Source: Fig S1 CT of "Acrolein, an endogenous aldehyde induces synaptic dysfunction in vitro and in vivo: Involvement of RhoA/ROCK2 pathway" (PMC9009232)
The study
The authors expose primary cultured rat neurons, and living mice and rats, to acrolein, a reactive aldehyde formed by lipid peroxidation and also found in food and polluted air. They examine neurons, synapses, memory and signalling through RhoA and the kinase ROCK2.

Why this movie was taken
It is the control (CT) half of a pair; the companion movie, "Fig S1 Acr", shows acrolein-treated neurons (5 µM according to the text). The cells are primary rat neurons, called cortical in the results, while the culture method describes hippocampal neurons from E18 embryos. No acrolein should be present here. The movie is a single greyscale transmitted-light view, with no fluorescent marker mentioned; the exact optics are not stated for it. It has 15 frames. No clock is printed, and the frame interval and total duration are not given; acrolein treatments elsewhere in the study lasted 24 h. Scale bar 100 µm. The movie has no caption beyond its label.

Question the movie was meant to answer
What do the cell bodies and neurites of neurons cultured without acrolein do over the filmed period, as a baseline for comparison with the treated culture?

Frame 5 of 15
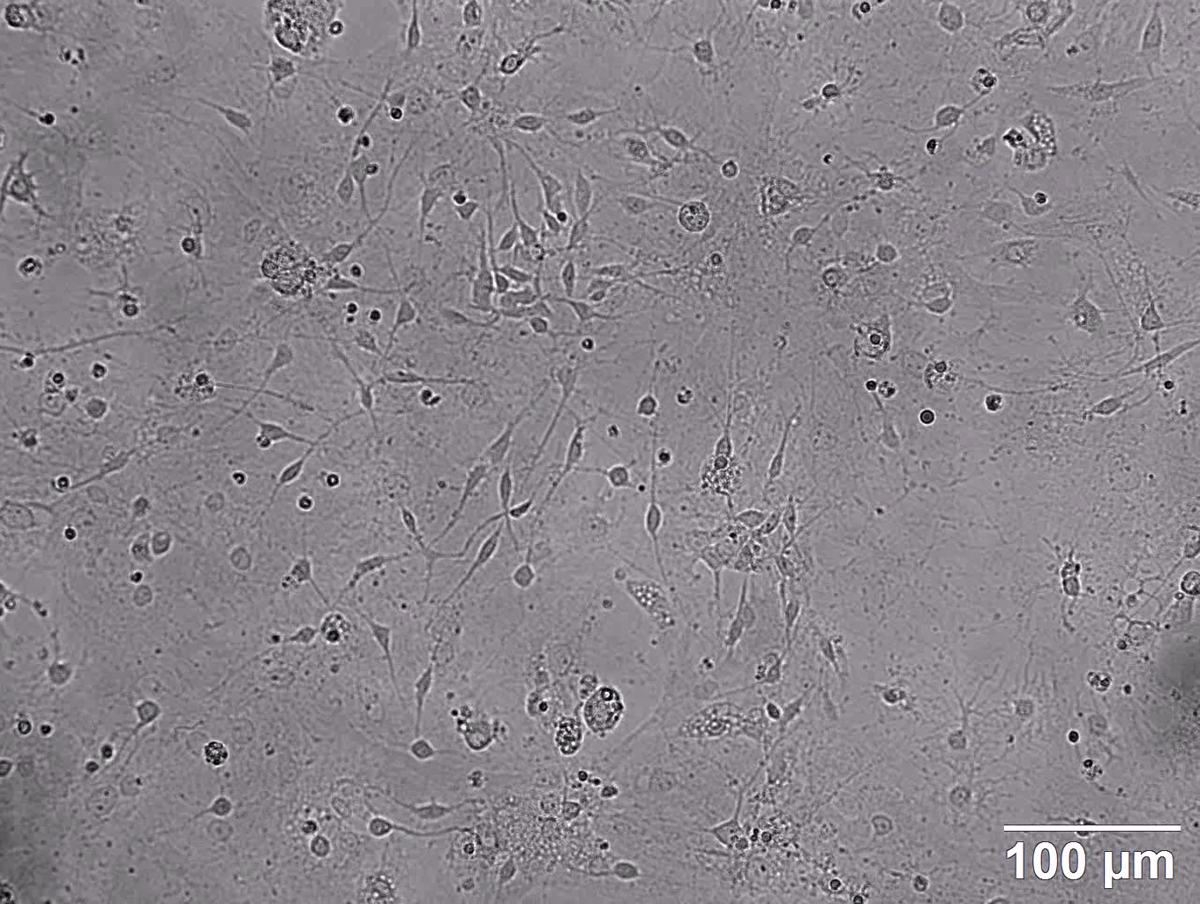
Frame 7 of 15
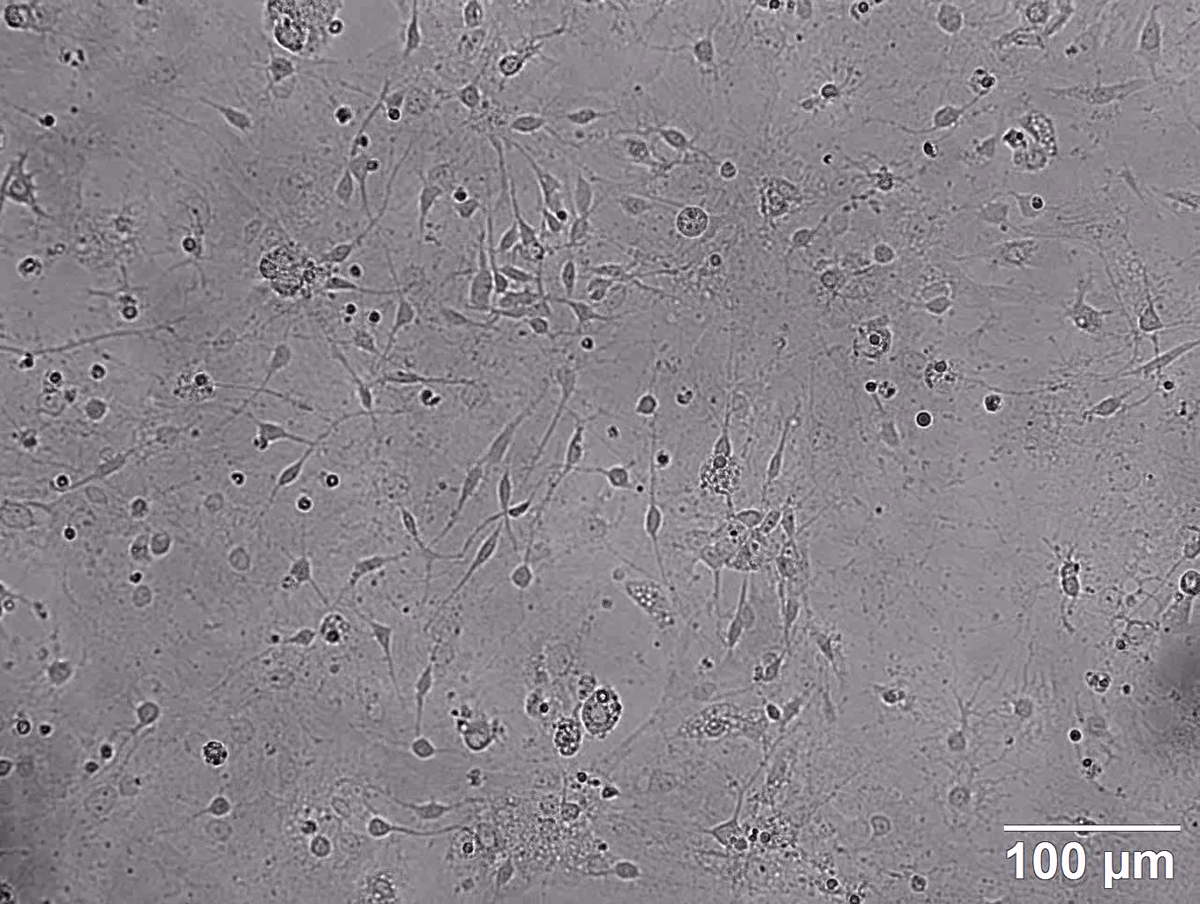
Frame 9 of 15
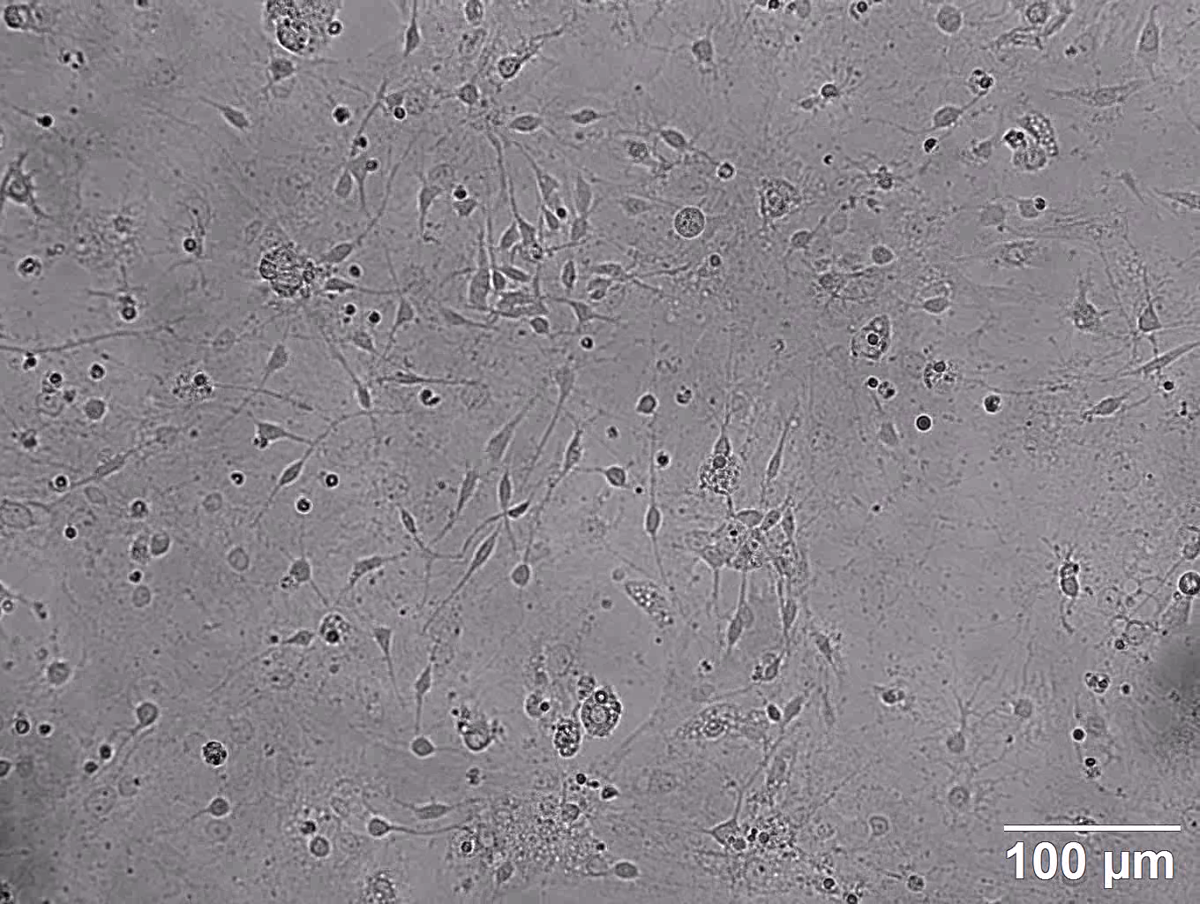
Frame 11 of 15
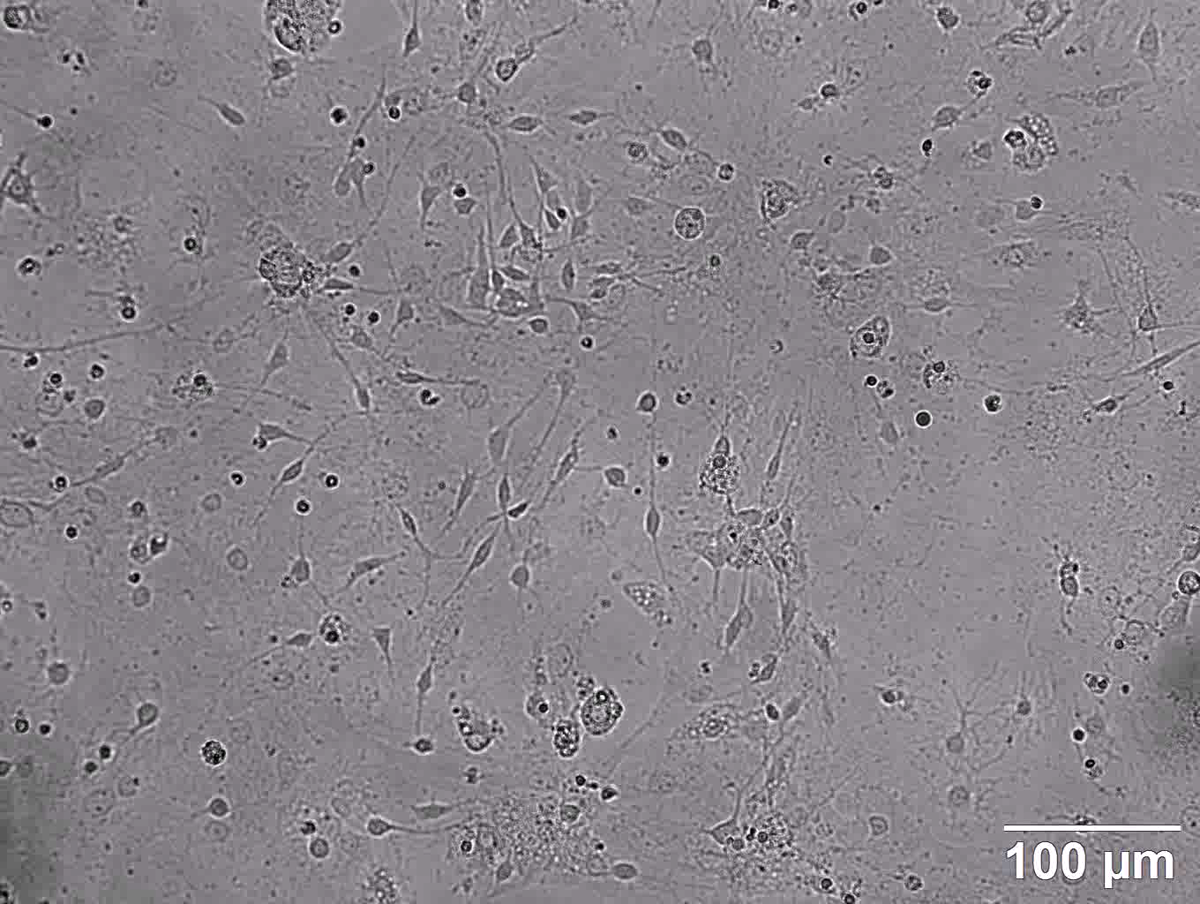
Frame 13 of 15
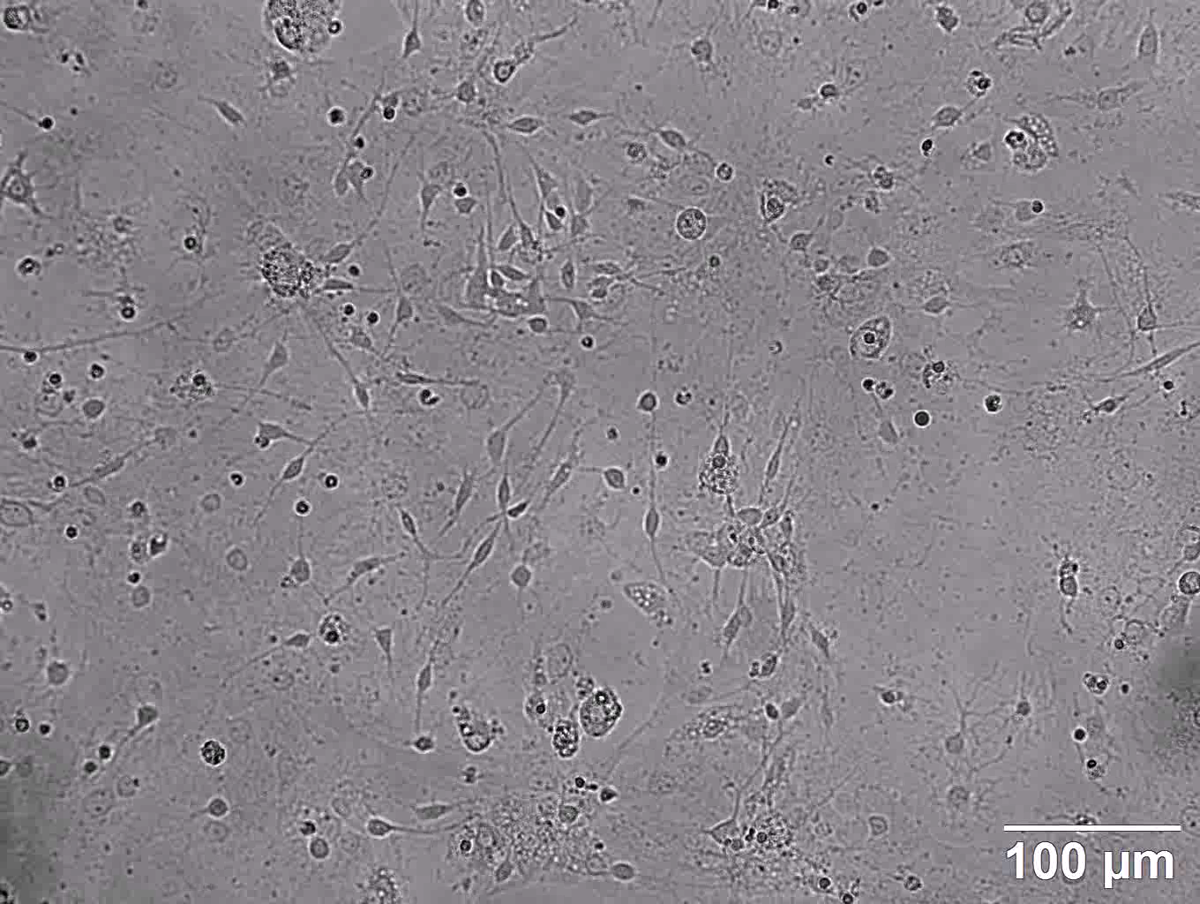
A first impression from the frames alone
Neighbouring neurons slide the same way along parallel neurites, one after another. Seen: the lower of the two somata that parted moves roughly 15 µm down its process. The spindle neuron beside it stays almost still until about frame 8, then moves nearly 20 µm in nearly the same direction. The upper partner later rounds and drops a few micrometres the same way, while the dark cell at the meeting point stays put, so this is not stage drift. Earlier notes treated these as separate slides. The shared direction and staggered starts could instead mean a common pull from the neurite junction, release of tension in the bundle, or contact-guided migration out of the group. Established: young neurons can move their soma along a process by actomyosin and microtubule forces. Inference: mechanical coupling between the cells. A RhoA–ROCK2 change could alter this movement as well as neurite length, so it is a useful baseline readout.

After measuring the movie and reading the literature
Two neighbouring neurons slide along separate processes
In one untreated neuron culture, two neighbouring spindle-shaped neurons each slid roughly 15 to 20 micrometres along their own nearly parallel processes in the same direction, one mostly later than the other, but a test across the field gave no support for neighbours sharing a direction beyond chance.

The coupling idea fails the one direct test this movie allows, and cutting or inhibitor tests cannot be run on it. Among parallel neighbouring movers in the control, 8 of 12 pairs go the same way, no more than expected if each cell picks its sense alone (p=0.19). Without the cluster that suggested the idea, 3 of 7 do (p=0.76). In the acrolein movie 2 of 10 do. The counts are small, so weak coupling could be missed.

The movements themselves are real for 2 of the 3 cells named. After removing a 2.8 px drift, the lower of the two parted somata moved down its process from the first frames to the last, about 14-20 µm in total and 8-12 µm from frame 5, the range reflecting methods that disagree. Its right-hand neighbour was nearly still to frame 7-9, then moved about 18 µm, mainly in two steps; the first step coincides with a codec refresh. The upper partner rounds, but its net shift is within tracking error. A fourth cell, above the junction, moves 5-9 µm down from the start. The starts are staggered, but it is not one after another, because the first cell never stops.

A shared pull is also not favoured. By eye, the two processes end at different places, neither at the dark cell's junction; the junction moves 2 px or less, and the cell beyond it first moves away from it, then back. A stuck junction could still pull. Each soma follows its own process, as 20 elongated movers tend to do (median 24° off axis, p=0.011). Two cells on nearly parallel processes agree in sense half the time by chance.

Evidence against my reading: before correcting for neurite orientation, control neighbours agree (p=0.008), though this fades when two regions are left out (p=0.11) or at a stricter threshold (p=0.13); and the cells in this cluster do all move down.

The source paper uses these movies for neurite damage and reports no soma movement in the passages read or figures opened. At DIV7 and within 24 h, about 20 µm of movement is unremarkable: rat cortical neurons migrate and cluster until about 15 DIV, and myosin II drives soma movement along a process in migrating neurons. Independent translocation is the simplest account. Its mechanism, and any role of ROCK2, is untested here.

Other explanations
1. Common pull from the neurite junction (about 5%). For: E moves towards it. Against: A and C run to different targets (by eye); the junction moves 2 px or less; D on its far side first moves away, then back. A firmly stuck junction could pull without moving, so not excluded.

2. Tension release or rear detachment in each cell separately (about 30% as a contributor; overlaps the best explanation). For: C leaves thin trailing fibres in frames 11-15, A has short prongs after parting from B. Against: A moves over many frames, not in one recoil; C in steps.

3. Mechanical coupling or sequential triggering of A and C (about 4%). For: C goes later and the same way. Against: no visible link, A never stops, E moves from frame 1, one ordering only, and 3 of 7 parallel pairs elsewhere agree.

4. Local sheet or substrate flow (about 5% here). For: coherent leftward 8-11 px movement in the upper right, and four cells of this cluster all moving down. Against: nearby debris, junction and G stay within about 1-4 px; background flow is at most 3 px.

5. Drift, focus or codec artefact (under 3%): drift 2.8 px, removed; C moves 30-36 px and A about 26-36.

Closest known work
Nearest opened: PMC6783273 (passages read), rat cortical cultures, cell bodies migrate and cluster until about 15 DIV. Same: soma migration in cultured rat cortical neurons at this age. Differs: a population clustering index, not paired slides along parallel neurites. Left as new: only the anecdote of two neighbours moving the same way at different times, in one movie, without statistical support for coupling.

PMC11790904 (passages read), olfactory interneurons: leading-process extension raises membrane tension, opens Tmem63b and activates myosin II at the rear to move the soma. Same: soma moves along its process. Differs: coupling within one cell, 3D gel, younger cell type.

PMC7490296 (abstract only): forces for saltatory neuronal migration. PMC4245908 (abstract only): axophilic migration of GnRH neurons with RhoA in the pathway.

Seven searches returned no paper on staggered, coupled sliding of neighbours; that does not establish absence.

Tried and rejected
Drift and codec freezing as the cause. Template tracking of A, which locks onto the process; profile peak and widest-dark-body disagree, so a range is given. Strip centroids include the process and were not used; for E they even return to 35 after 38 px. Neighbour-direction cosine: significant over the whole field, not robust, and confounded by aligned neurites; replaced by the orientation-conditioned sense test, which is negative. Junction pull: targets differ and nodes are nearly still (left node match only 0.67). Parallel spindles near 735,640 and 790,620 appear to shift towards the clump above them (by eye), and a nearby cell moves -11,-13 px: ordinary movement towards a cluster is possible, not measured as pairs.

